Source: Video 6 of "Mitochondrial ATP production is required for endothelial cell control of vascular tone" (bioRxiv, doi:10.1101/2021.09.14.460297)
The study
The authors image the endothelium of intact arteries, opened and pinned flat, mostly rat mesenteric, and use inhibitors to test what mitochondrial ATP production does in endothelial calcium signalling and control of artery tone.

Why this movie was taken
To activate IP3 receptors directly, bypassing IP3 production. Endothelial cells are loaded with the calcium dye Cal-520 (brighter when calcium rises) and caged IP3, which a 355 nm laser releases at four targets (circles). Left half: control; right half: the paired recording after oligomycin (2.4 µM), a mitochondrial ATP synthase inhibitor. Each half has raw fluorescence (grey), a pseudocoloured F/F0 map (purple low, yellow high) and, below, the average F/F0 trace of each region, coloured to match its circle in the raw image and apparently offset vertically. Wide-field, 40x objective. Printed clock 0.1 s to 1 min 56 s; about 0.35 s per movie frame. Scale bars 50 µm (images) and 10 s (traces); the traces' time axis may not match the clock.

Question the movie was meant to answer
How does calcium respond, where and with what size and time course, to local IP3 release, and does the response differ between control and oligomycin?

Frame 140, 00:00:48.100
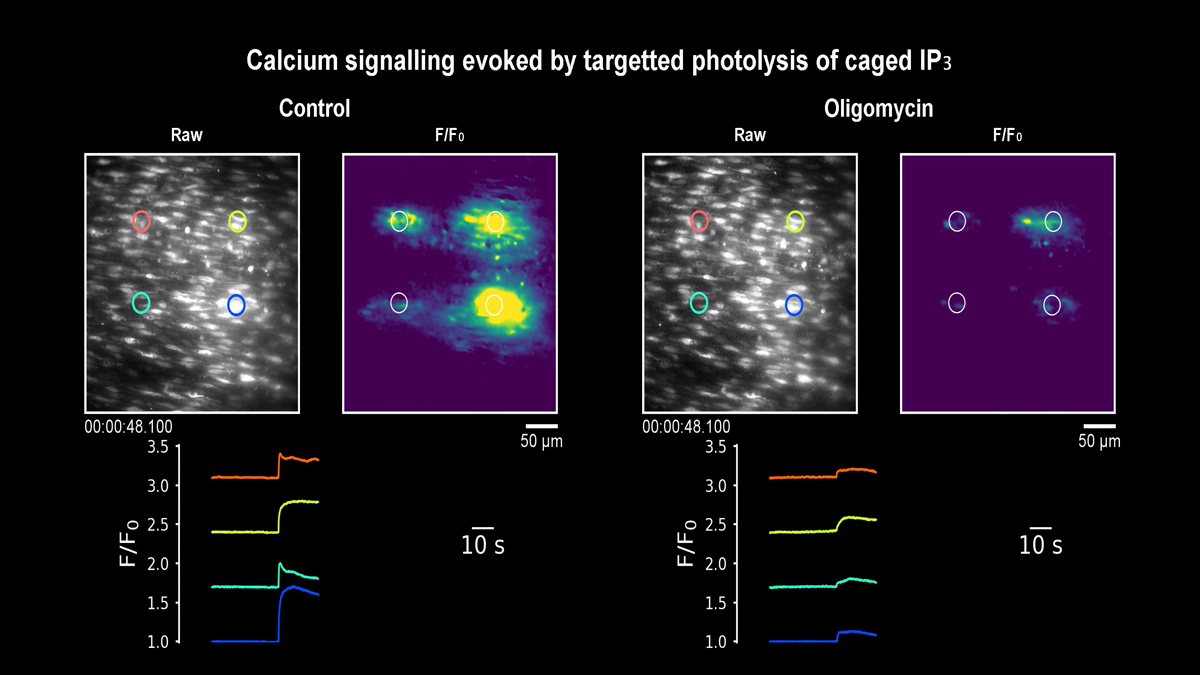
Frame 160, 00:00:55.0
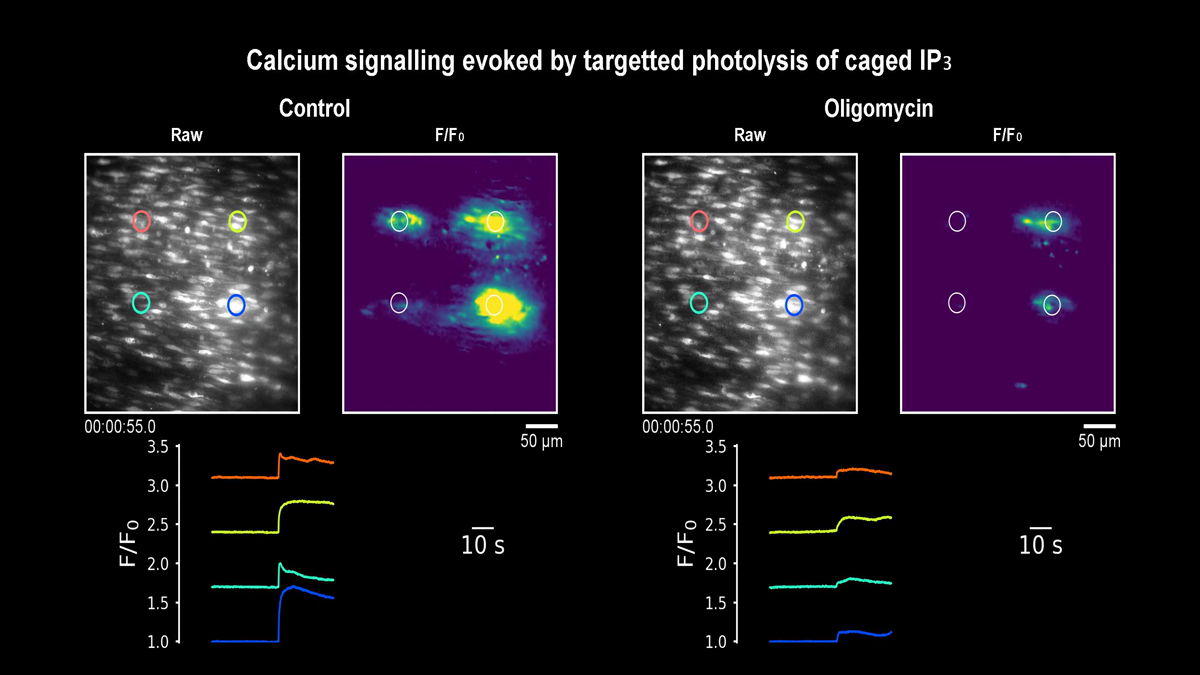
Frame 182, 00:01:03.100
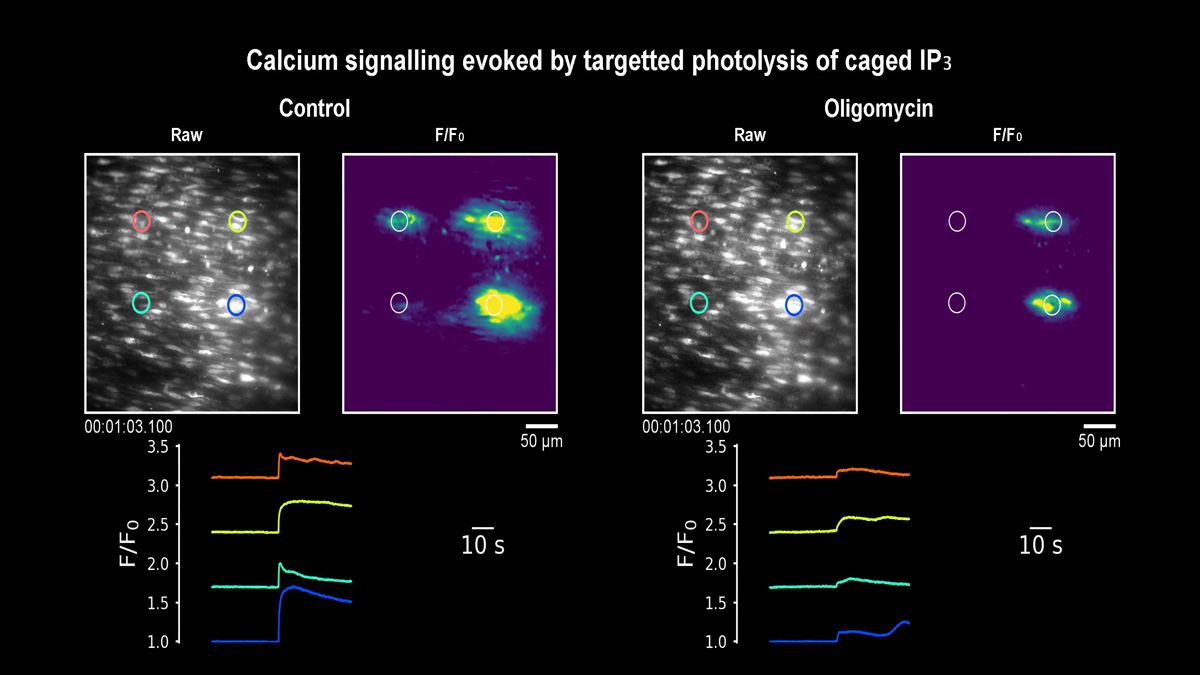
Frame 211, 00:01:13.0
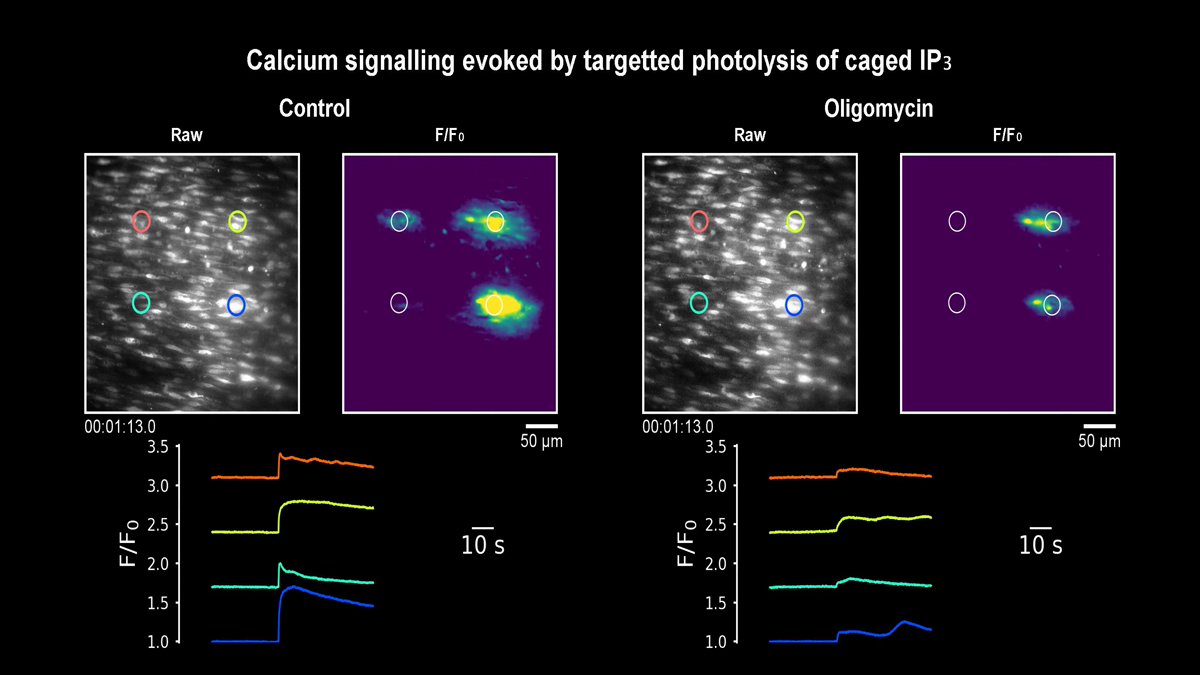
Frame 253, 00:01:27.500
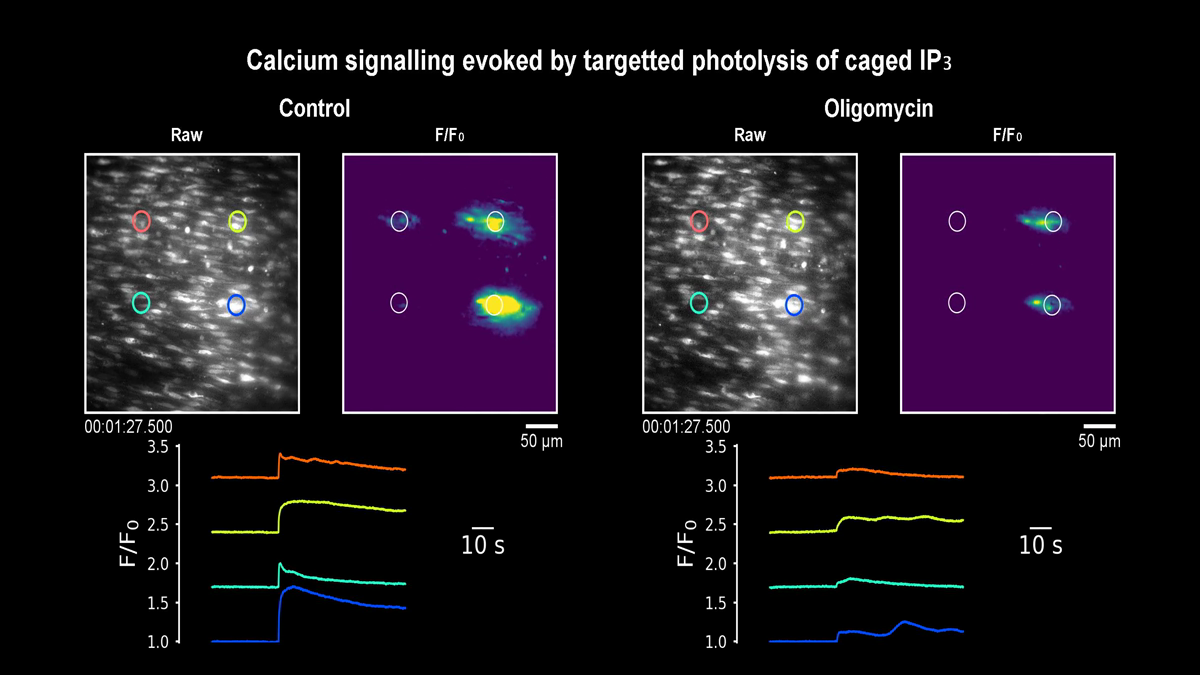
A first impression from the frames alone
After a weak first response, oligomycin-treated cells release calcium in repeated out-of-step cycles, while the same sites in control decline without cycling. Seen: the upper-right average peaks near 0.19 F/F0 above baseline at about 37 s, then has maxima near 54 s, 1 min 10 s and from 1 min 35 s. The lower-right has maxima near 1 min 1 s (0.25) and 1 min 21 s (0.15). The lag between the sites grows from about 7 to 11 s, and the left-hand sites decay smoothly, so global movement or illumination drift is unlikely. Known: in other cells, intermediate IP3 drive gives oscillations and strong drive gives sustained calcium. Inference: blocking ATP synthase may change the response mode as well as its size, by lowering effective receptor drive. A weaker second uncaging could do the same.

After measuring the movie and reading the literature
Calcium rebounds at two sites under oligomycin
With mitochondrial ATP synthesis blocked, calcium rose again after the first IP3 response at 2 of 4 target sites in an artery lining, but 1 of 4 sites also did so before the drug, so one recording cannot show that the drug causes it.

What cannot be run here: a dose-matched weak flash, a repeat flash in vehicle, and single-cell traces from all five arteries. The cause is therefore untested.

What is seen: after a flash of IP3, calcium rose again at 2 of 4 target sites with oligomycin and at 1 of 4 in control. With oligomycin the upper-right region has maxima at 36.5, 53.3, 70.5 and 95.5 s and the lower-right at 37.8, 61.0 and 81.9 s; in control the upper-left has later maxima at 46 and 56 s. Raw pixels agree with printed traces, drift is at most about 0.15 pixel, and the oligomycin left sites decay smoothly, so movement is unlikely.

In a chosen patch beside the upper-right target, later peaks at 71 and 101 s appear with oligomycin and not in control. The same fluctuation added to the control decay is detected, so control was not blind. A patch beside the control upper-left target peaks at 44 and 56 s.

An unchosen screen of the same bright spots in both recordings is less striking. Near the targets, responders fall from 26 to 6 of 35. A clear later peak occurs in 1 of 26 control responders and 2 of 6 oligomycin responders, or 1 of 22 and 2 of 6 when response size is matched. This leans against ordinary variation, but the two spots share one cluster and p is about 0.08 to 0.11. No spot had two clear later peaks. Saturated spots, including the lower-right core, are missing. The first response was unchanged in the chosen patch but reduced in both rebounding spots, so neither size rule is established. One of 80 distant spots also fired with oligomycin.

No other movie uses uncaging. In Videos 2 to 4 repeated peaks fall after oligomycin, from 12 to 0, 55 to 0 and 69 to 8 rows.

The paper reports inhibition. Fig. 7B shows the control ripples, Fig. 7C shows late single-cell spikes in both conditions, and Fig. 7D-E measure only number and amplitude. Asynchronous oscillation is known in untreated endothelium, and weaker flashes give smaller responses.

My reading: oligomycin mainly reduces how many cells respond, and a few remaining cells cycle as untreated cells can (about 60%). A drug-induced change of pattern is possible (about 17-20%), and a weaker second flash could look the same. What is left as new is a time course in one movie.

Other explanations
1. ATP-synthase block changes response pattern in the same cell. For: chosen patch x128,y64 declines in control and has two later peaks after drug; 2 of 6 against 1 of 26 responders. Against: one recording, 2 of 4 sites, one cluster in the unchosen screen, p about 0.08; 1 of 4 control sites cycles; Videos 2-5 show no increase. About 20%.
2. Weaker second flash (used cage, stores not refilled), giving intermediate drive. For: same field flashed twice; the group allows 15 min for refilling (PMC9328419); rebounding unchosen spots had smaller first peaks. Against: the same paper reports reproducible repeats; weakest oligomycin sites (left) do not cycle; one chosen patch kept its first peak. Untested here. About 17% as the main cause.
3. Unprompted events added to the decay. For: 1 of 80 far spots fired at 54 s. Against: recurrence at a target patch. Included in the best explanation as a contributor.
4. Movement, focus, lighting or plotting. Against: drift <=0.15 px, sites out of step, left sites smooth, raw agrees with printed traces. Under 3%.

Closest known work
Nearest: PMC9909368 (opened, passages), the published version: same uncaging experiment; reports fewer and smaller responses; what is left as new is only the time course, later rises at 2 of 4 sites in its Video 6. PMC4836367 (opened, passages): repeated, out-of-step oscillations under ACh in untreated endothelium; no oligomycin. PMC6341391 (opened, passages): repeated events from single sites in untreated cells; oligomycin leaves ionomycin-releasable stores unchanged; no change of pattern in the passages read. PMC9328419 (opened, passages): repeat and dose-graded uncaging without oligomycin; reproducible, smaller with weaker light; cycling not mentioned in the passages read. PMC6891240 (opened, passages): H2O2 reduces caged-IP3 responses and ACh oscillation frequency, the opposite direction for cycling. PMC6409003 (search abstract only): IP3-linked oscillations in corneal endothelial cells.

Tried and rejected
First trace extraction mixed colours; redone. Whole-panel registration was pinned by the static circles; repeated on circle-free tiles. Raw intensity in the right-hand circles rejected for saturation. Tile counts rejected as a cell count. The earlier idea that the first peak is unchanged in cycling cells did not generalise: 1 chosen patch for it, 2 of 2 unchosen rebounding spots against it. The idea that equal response size explains cycling in both recordings was tested by matching spots and was not supported: 1 of 22 against 2 of 6. Searches on mitochondrial inhibition and oscillation pattern found no match in native endothelium; titles and abstracts of open papers only.

